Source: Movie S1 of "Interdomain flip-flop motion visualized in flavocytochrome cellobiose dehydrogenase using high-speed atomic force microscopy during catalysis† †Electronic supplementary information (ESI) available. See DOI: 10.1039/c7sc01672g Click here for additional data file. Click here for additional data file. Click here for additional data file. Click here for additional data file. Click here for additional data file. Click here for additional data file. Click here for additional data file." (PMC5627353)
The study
The authors anchor single molecules of deglycosylated cellobiose dehydrogenase from the fungus Phanerochaete chrysosporium (PcCDH) to a heme-modified flat gold surface in liquid. The enzyme has a dehydrogenase domain (with FAD) and a cytochrome domain joined by a flexible linker. Protein lacking its heme is attached through the empty heme pocket of the cytochrome domain. They ask how the domains behave at different cellobiose concentrations.

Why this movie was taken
It is the condition without cellobiose, the enzyme's substrate. No cells or fluorescent markers are present; colour shows surface height, brighter being higher. Single panel, 300 × 180 nm, axes in nm. Frames are 0.3 s apart, with the printed clock running from 0 to 73.5 s; playback is 4.52x.

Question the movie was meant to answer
What do the anchored enzyme molecules look like, and do their shapes or positions change over time, when no substrate is present?

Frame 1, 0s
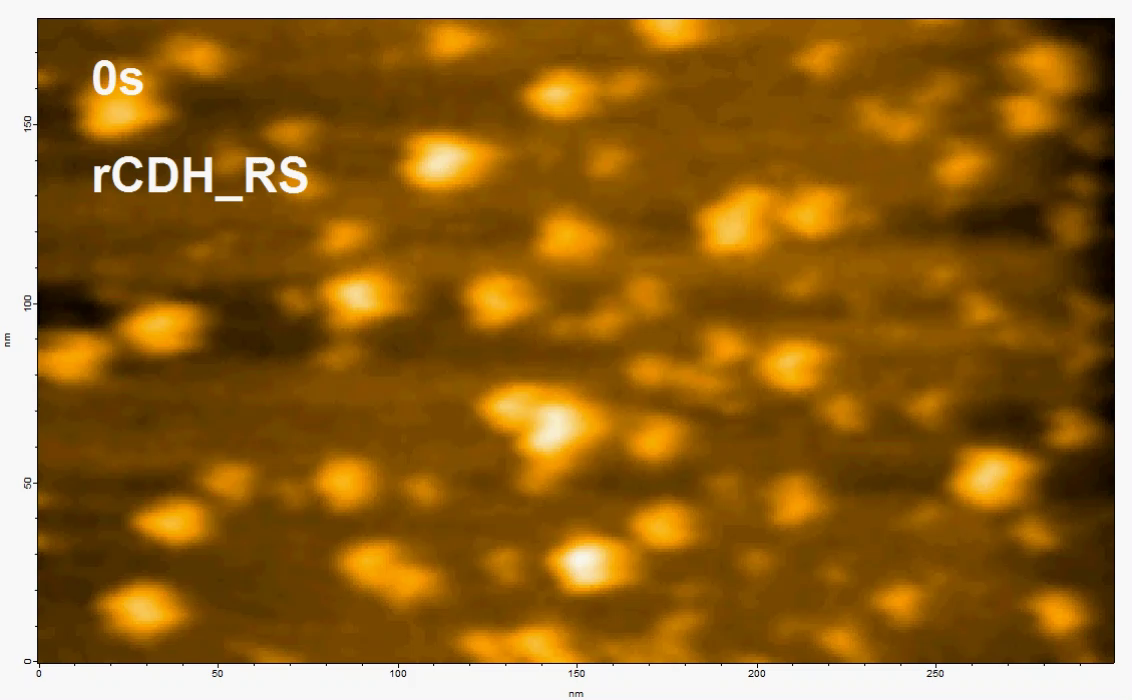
Cellobiose dehydrogenase is a secreted enzyme that wood-rotting fungi use in breaking down cellulose. Its dehydrogenase domain oxidises cellobiose at the FAD, and the reduced FAD can pass electrons one at a time to the heme in the cytochrome domain, which in nature hands them on to lytic polysaccharide monooxygenases. From other work, the linker lets the domains close up for electron transfer between them and open so the heme can reach a partner. Here the cytochrome domain should be held by heme grafted to the gold, leaving the dehydrogenase domain tethered but able to swing. Without cellobiose the FAD has no electrons to deliver, so this movie tests how much the enzyme moves when it is not turning over.

At the start, the enzyme is spread sparsely enough to see single particles, mostly compact, rounded bodies about 15–25 nm across; the tip widens them beyond the protein's true size, and most show no separate domains. A few are double or lobed, as in the lower-right pair of the close-up, which could be two domains of an open molecule or two neighbours. Taller particles may be upright molecules or clusters; the faint, low ones may be partly attached protein or surface roughness. Movement cannot be judged from one frame.

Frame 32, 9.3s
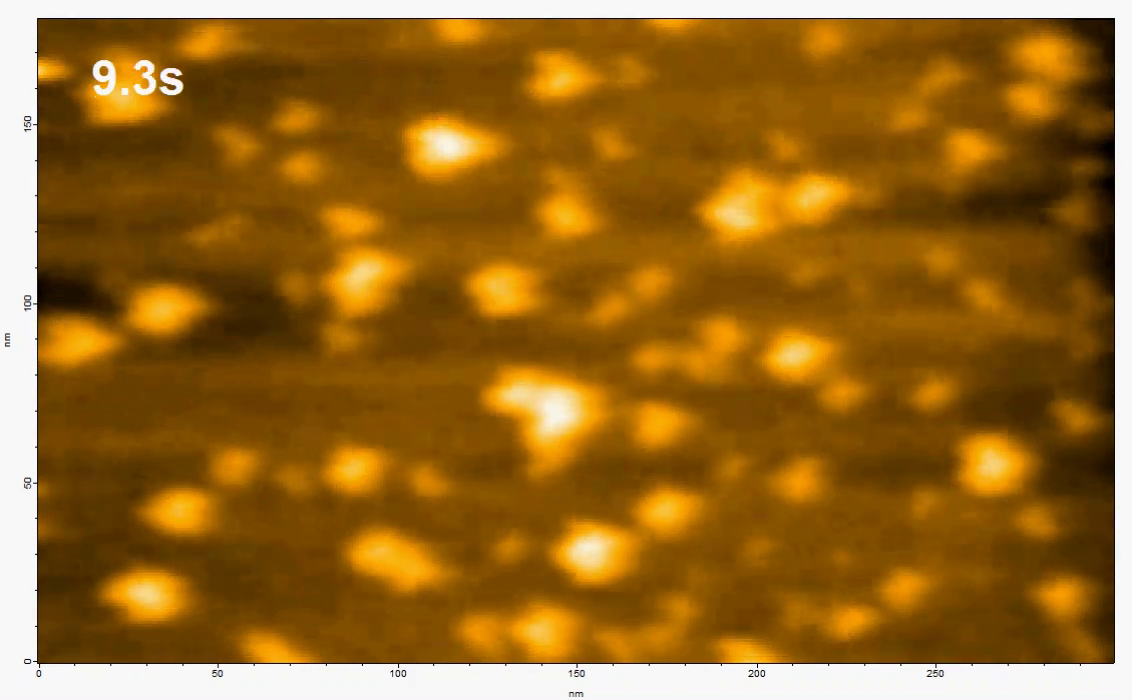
Without substrate, the anchored enzyme molecules stay where they are. Over 9 s the larger particles keep the same neighbours and spacing, and none clearly leaves or arrives. All shift together by about 4 nm, which is stage drift and not protein movement. Such fixed positions fit attachment through the heme pocket, though nonspecific adsorption would look the same. One small, low particle does arrive: it appears just above the close pair at upper right between 6.0 and 6.3 s and stays, probably loose protein adsorbing.

Most outlines lean to one side and straighten again about every 4–5 s. Low debris does the same, with timing set by its place along the scan, so this rhythm comes from the scan and not from domains opening and closing. It explains the molecule in the left half with a smaller particle just above it, which is elongated at 1.2–2.7 s, nearly round by 3.9 s, and elongated again near 6 and 9 s. Linker motions much faster than the 0.3 s frame interval would be blurred or missed, so steady positions do not prove that the domains are locked together.

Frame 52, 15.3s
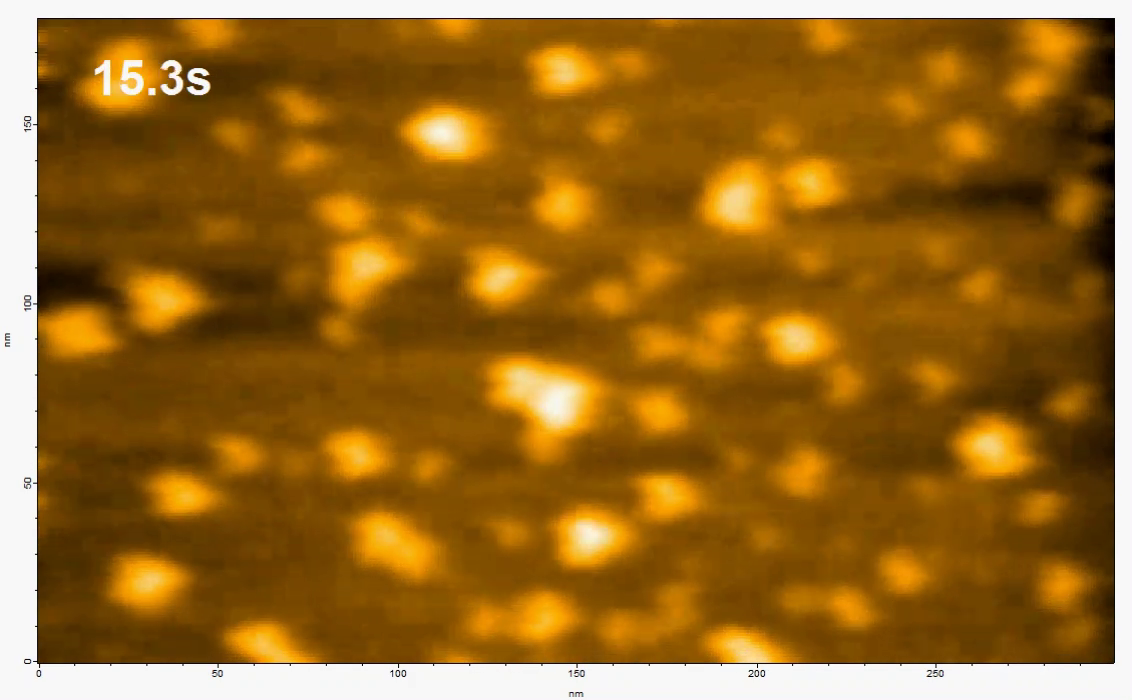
Without substrate, the anchored enzyme still shows no sustained domain motion. Apart from another shared drift of about 4 nm, the larger particles keep their spacing. The molecule that leaned earlier straightens at about 11–12 s and leans again at 13.5–15 s, in step with the scan rhythm seen across the field, so it has not settled into a new orientation.

The tall three-lobed particle near the centre spans about 30 nm, too large for one CDH even with tip broadening, so it is probably several molecules packed together. Its lower lobe shortens and lengthens with that same rhythm, which gives no evidence for a loose domain. In the close pair at upper right, the left member ends more upright and better separated from its neighbour, but a change of this size must outlast the rhythm to count. The tall particle below and right of the cluster sags slightly.

At 12.3 s a faint, low particle appears within one frame just above and right of the leaning molecule, and it stays. It is probably protein loosely settling on the surface, and is too low to identify as an intact enzyme.

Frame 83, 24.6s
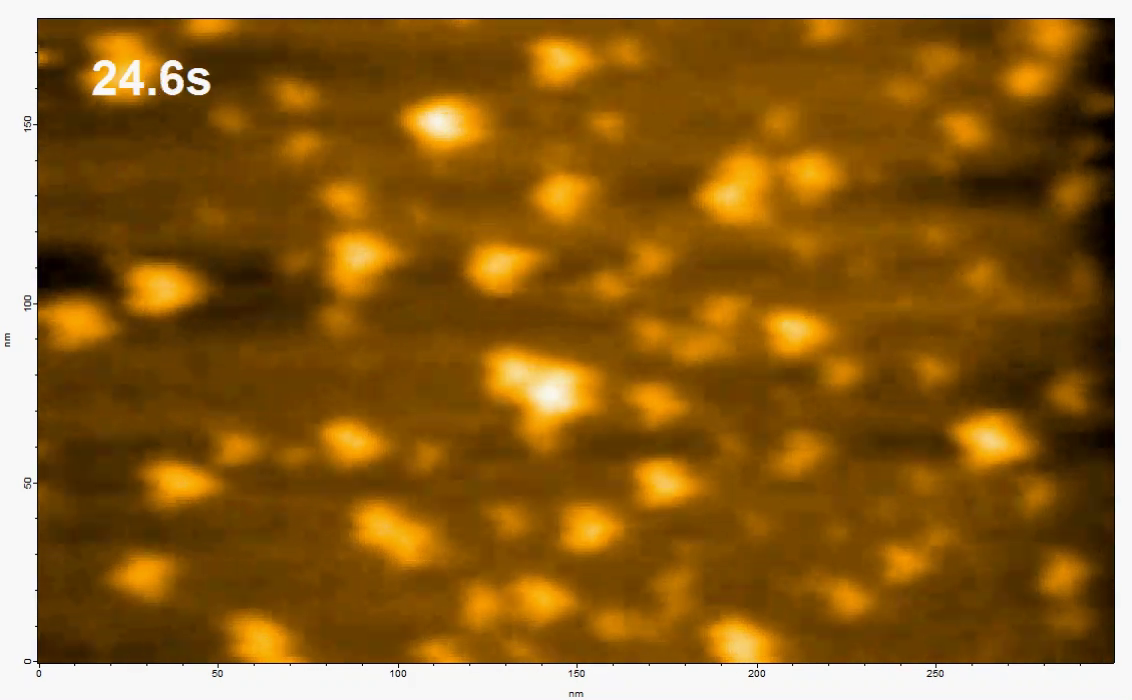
Two anchored molecules lose height without moving, although no substrate is present. The isolated molecule near the lower-left corner drops between 21.3 and 21.6 s, a single frame interval. The tall particle below and right of the three-lobed cluster stays tall until 22.8 s, then falls over 23.1–23.4 s and is clearly lower at 24.6 s. The cluster and the other tallest particle keep their height, so a general imaging change is unlikely. A dehydrogenase domain may have tilted down toward the gold, or material on top may have been lost; tip force could cause either.

Other molecules change the opposite way. The one just above and right of that tall particle becomes taller at about 16–18 s and stays so. The right member of the pair at the left edge rises until about 20 s and then sinks back. Opposite changes in different molecules point to local events.

Everything else keeps its place apart from a shared drift of about 3 nm. The left member of the upper-right pair alternates between compact and two-lobed in step with the scan rhythm, so this is not evidence of domain motion. The faint particle beside the leaning molecule has faded, which fits weak attachment. A streak at 19.8 s, gone by 21.6 s, may be loose protein crossing the scan or a tip disturbance.

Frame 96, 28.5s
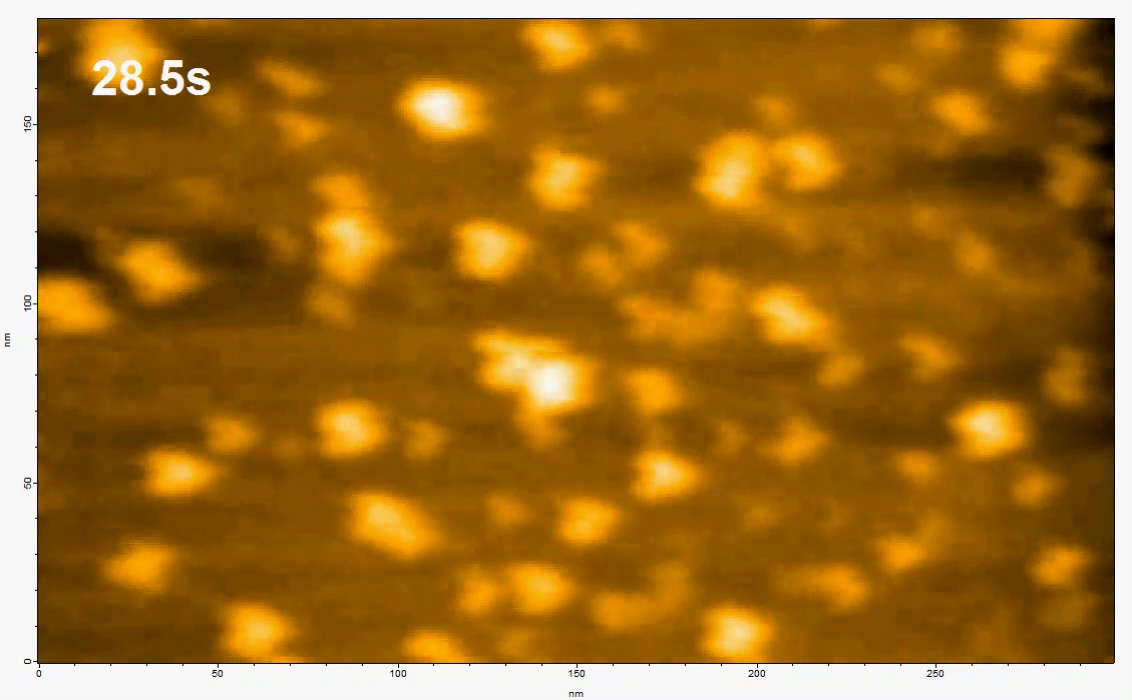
Without substrate, the enzyme molecules still hold their places and drift together by about 3.5 nm. The two molecules that lost height earlier do not regain it, and the one below and right of the cluster sinks further by about 27 s, so whatever tilted or came off has not returned.

One molecule left of and slightly below the cluster changes the other way. From about 25.5 s its upper side swells, and by 28 s it is taller and rounder. Its dehydrogenase domain may have lifted or reoriented on the linker, or protein may have landed on it. A small particle below and left of the tall one near the right edge also grows taller from about 27 s. The faint particle beside the leaning molecule is gone by 26.4 s.

The most widespread change comes between 28.2 and 28.5 s, when molecules jump together by more than 1 nm in one frame and broaden, often toward the upper left. The molecule in the close-up with small neighbours above and below becomes more upright and nearly touches the upper one. Separate enzymes have no reason to move their domains at the same instant, so a scan step or altered tip contact is more likely.

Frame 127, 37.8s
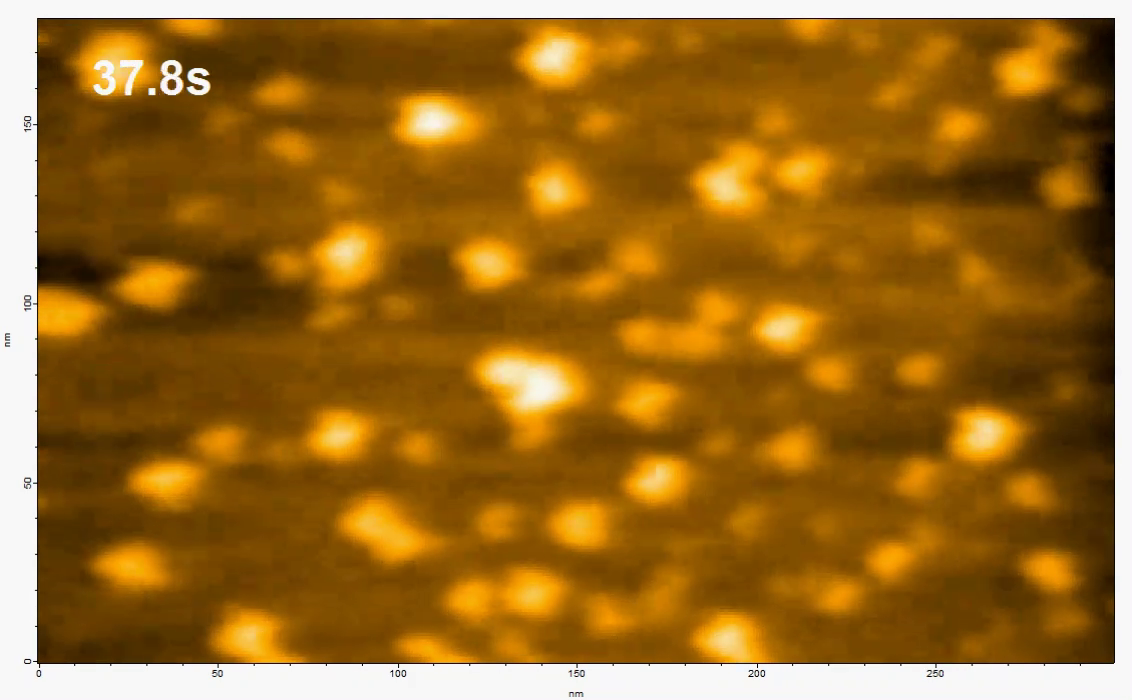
Without substrate, the larger enzyme molecules stay anchored, with a net shared drift of about 3 nm. The collective jump and upper-left lean of 28.5 s undo themselves by about 31 s, which confirms a scan disturbance and not a domain response.

Some single particles change and do not revert. The small particle just above the molecule with small neighbours above and below loses height between 28.5 and 28.8 s, leaving only a faint trace at 37.8 s. The larger molecule stays put, so the upper body is probably weakly bound protein that partly detached or flattened; a dehydrogenase domain folding back on its linker is possible but less supported. The low particle to its left becomes clearer at 31.2 s. An anchored molecule near the upper edge becomes about a third taller at 31.5–33 s and stays so, and in the upper-right corner a body beside the anchored molecule becomes prominent at 33.3 s. These may be a lifted domain or added protein, but they follow closely on the disturbance, so the tip may have caused them.

The long molecule below and left of the cluster is clearly two-lobed at 31.5 s and 36.3–37.8 s, about one scan rhythm apart. It may be an open enzyme or two packed neighbours, but its changing cleft is not evidence of opening and closing.

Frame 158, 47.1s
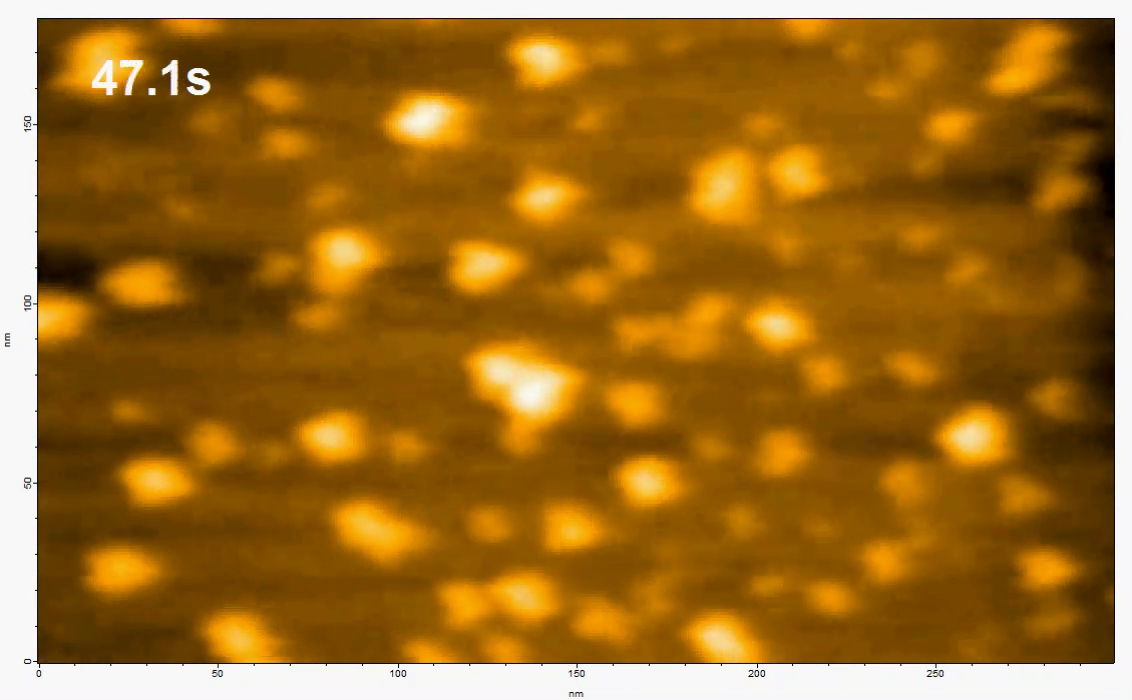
Without substrate, the anchored enzymes again keep their neighbours and spacing, sharing only about 2 nm of drift. The clearest new arrival is a small, low particle on previously bare surface, above the molecule near the left edge. It is absent at 39.9 s, present at 40.2 s and still there, though fainter, at 47.1 s. It is probably loose protein or a fragment that has settled and stuck weakly, and it is too low to call an intact, heme-anchored enzyme. A brief streak higher up at 39.3 s may be material crossing the scan, but nothing links the two.

Bare surface left of the cluster also holds a faint patch, briefly at 37.5 s and then at about 41.4–42.6 s, before it clears. Protein probably touches down there without staying.

The long molecule below and left of the cluster keeps its length and orientation while its cleft blurs, so any two domains or packed neighbours are not moving apart. The left member of the upper-right pair is lobed at 45.6 s and smooth at 47.1 s, a change that belongs to the scan rhythm shared by the whole field. No enzyme shows a domain movement of its own that stands out from that rhythm.

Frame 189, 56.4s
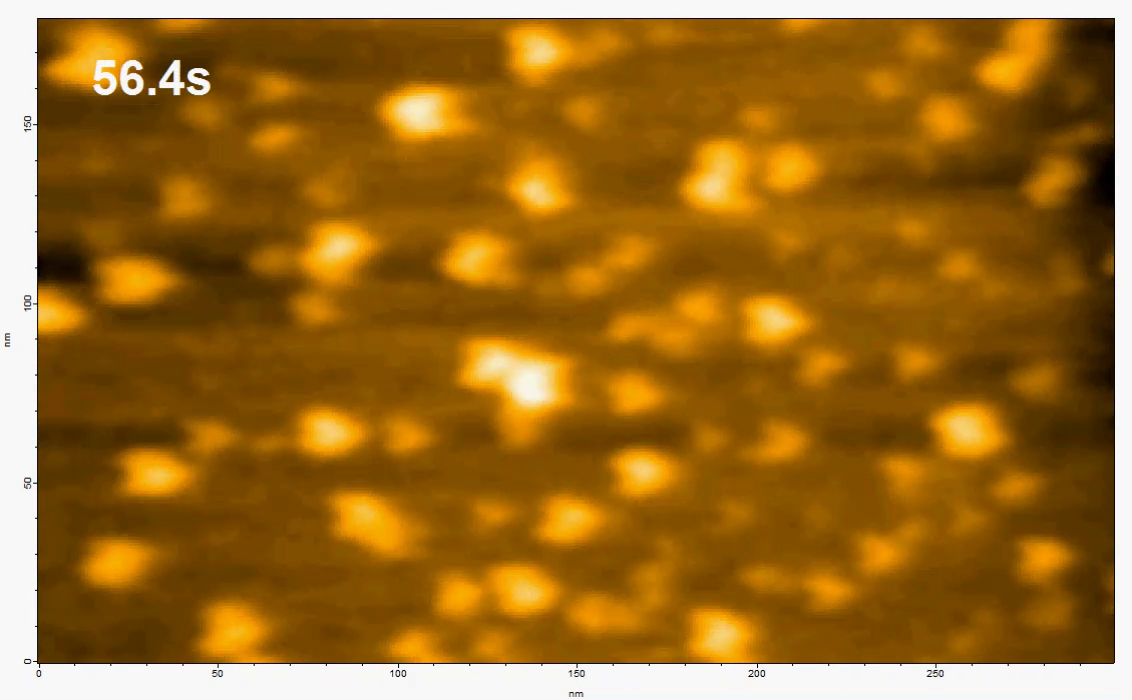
Without substrate, the larger enzyme molecules remain anchored, sharing about 2 nm of drift, while the loose material between them keeps changing. The small particle that settled at 40.2 s above the molecule near the left edge is gone by 48.0 s and does not return, so it was held for only about 8 s, as expected of weak adsorption.

A different low body, higher up and just above the pair at the left edge, becomes taller and broader from about 49.2 s and stays so to 56.4 s, its outline varying between round and oblique. It may have reoriented, or more protein may have joined it. A domain lifting off the gold is possible, but it remains lower than the nearby enzymes.

The left member of the upper-right pair shows a change that outlasts the scan rhythm. Between about 47 and 51 s its upper lobe becomes about a quarter taller and stays higher than before, while the lower lobe and the neighbour change little, and at 56.4 s it is clearly two-lobed. A dehydrogenase domain may have lifted on its linker, or one of two packed molecules may have risen or gained protein. This is one slow shift and not a cycle of opening and closing.

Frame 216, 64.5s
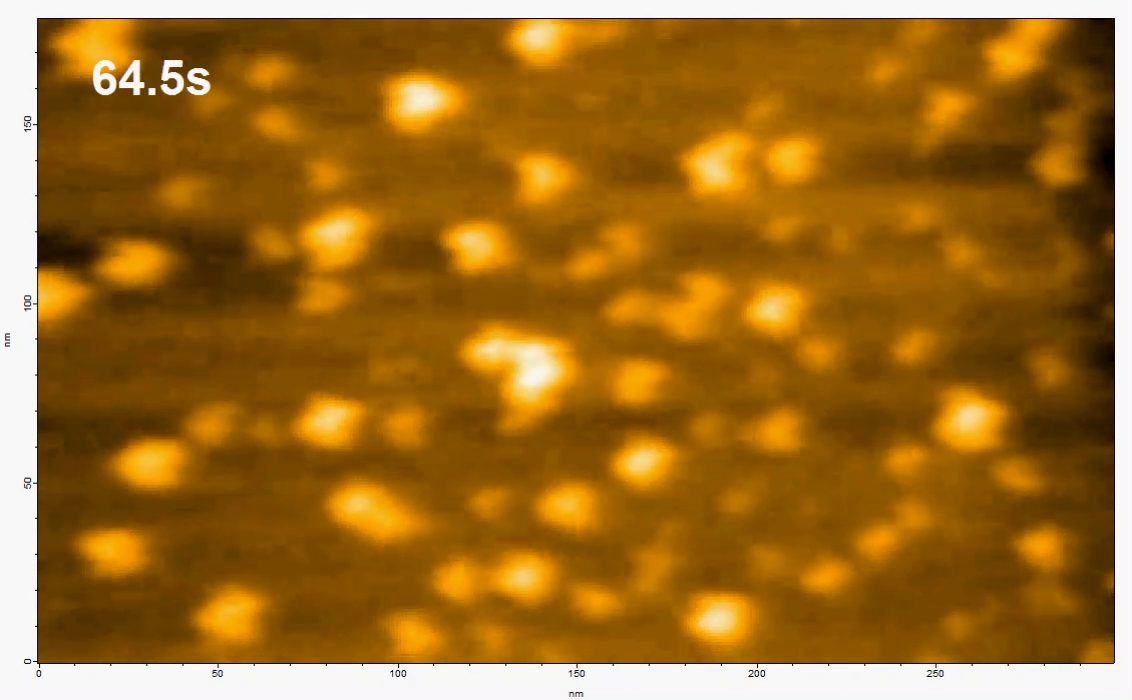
Without substrate, the anchored enzymes still keep their neighbours and spacing, sharing about 3 nm of drift, while low, loosely held material accounts for the clearest changes. A small particle present since the start, between the molecule near the upper edge and the close pair, vanishes between 60.9 and 61.2 s and does not return. Its sudden loss fits weakly held protein detaching or being swept off by the tip.

A patch shows left of the cluster from 59.7 s, is strongest at 60.9 s, nearly vanishes by 61.8 s, shows again at 63 s and is barely visible at 64.5 s. Faint material touched the same spot earlier, so this is probably a site where protein binds too weakly to stay still, or is nudged by the tip.

The low body above the pair at the left edge drops at 56.7–57.0 s and stays low, so its gain in height was temporary. The faint body above the molecule with small neighbours becomes more distinct at the same time, so its loss was not complete; it may have reoriented or gained material.

The left member of the upper-right pair changes outline with the scan rhythm, but its upper lobe remains taller than early in the movie. Nothing here resembles repeated domain opening.

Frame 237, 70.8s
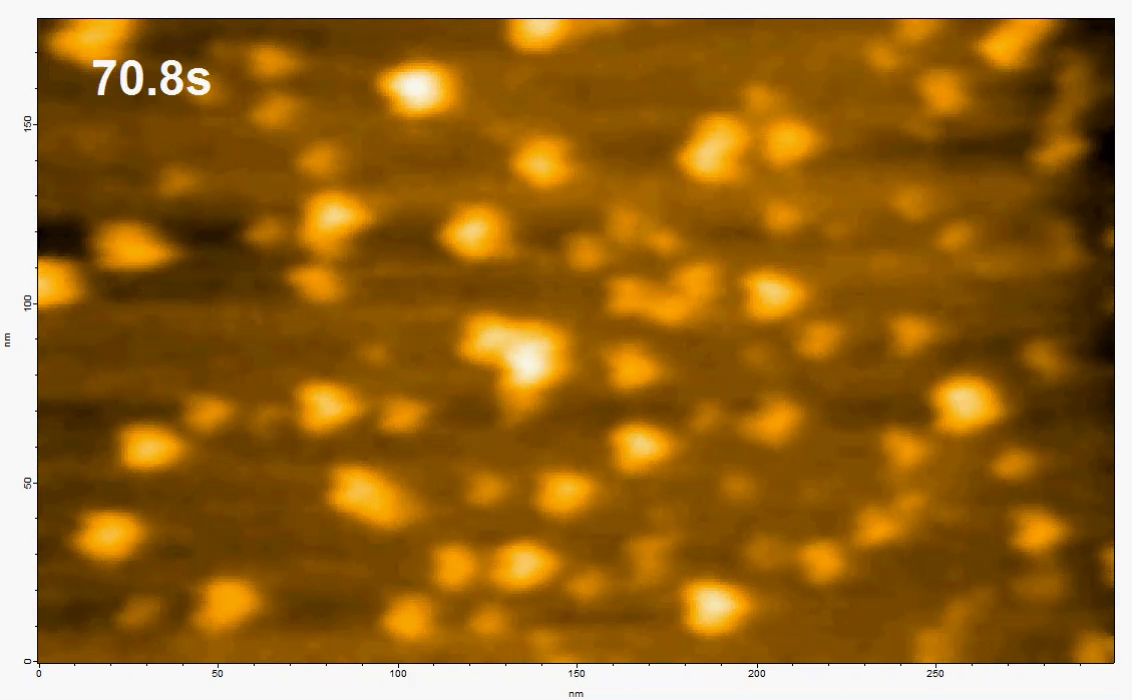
Without substrate, the anchored enzymes still keep their neighbours and spacing, sharing about 4 nm of drift, with no repeated domain opening. The patch left of the cluster is streaky at 65.4 s, then fades and returns as a small, faint spot by 70.8 s. Its repeated reappearance at about the same place makes one weakly held body, nudged by the tip or flexing on the surface, likelier than separate visits.

Two low particles appear on bare surface. One lies below the close pair at upper right from 68.1 s and stays, fading briefly at 70.5 s. The other is visible near the lower-left corner by 70.2 s and must persist to count. Both are probably loose protein settling.

The left member of the upper-right pair is upright at 70.8 s and better separated from its neighbour. Its leaning and straightening follow the scan rhythm, but its upper lobe stays taller than it was early in the movie, so only that slower change can be credited to the particle.

A streak beneath one anchored molecule near the left edge at 67.8 s is gone by the next frames, leaving that molecule in place, so it was a passing tip disturbance or loose protein.

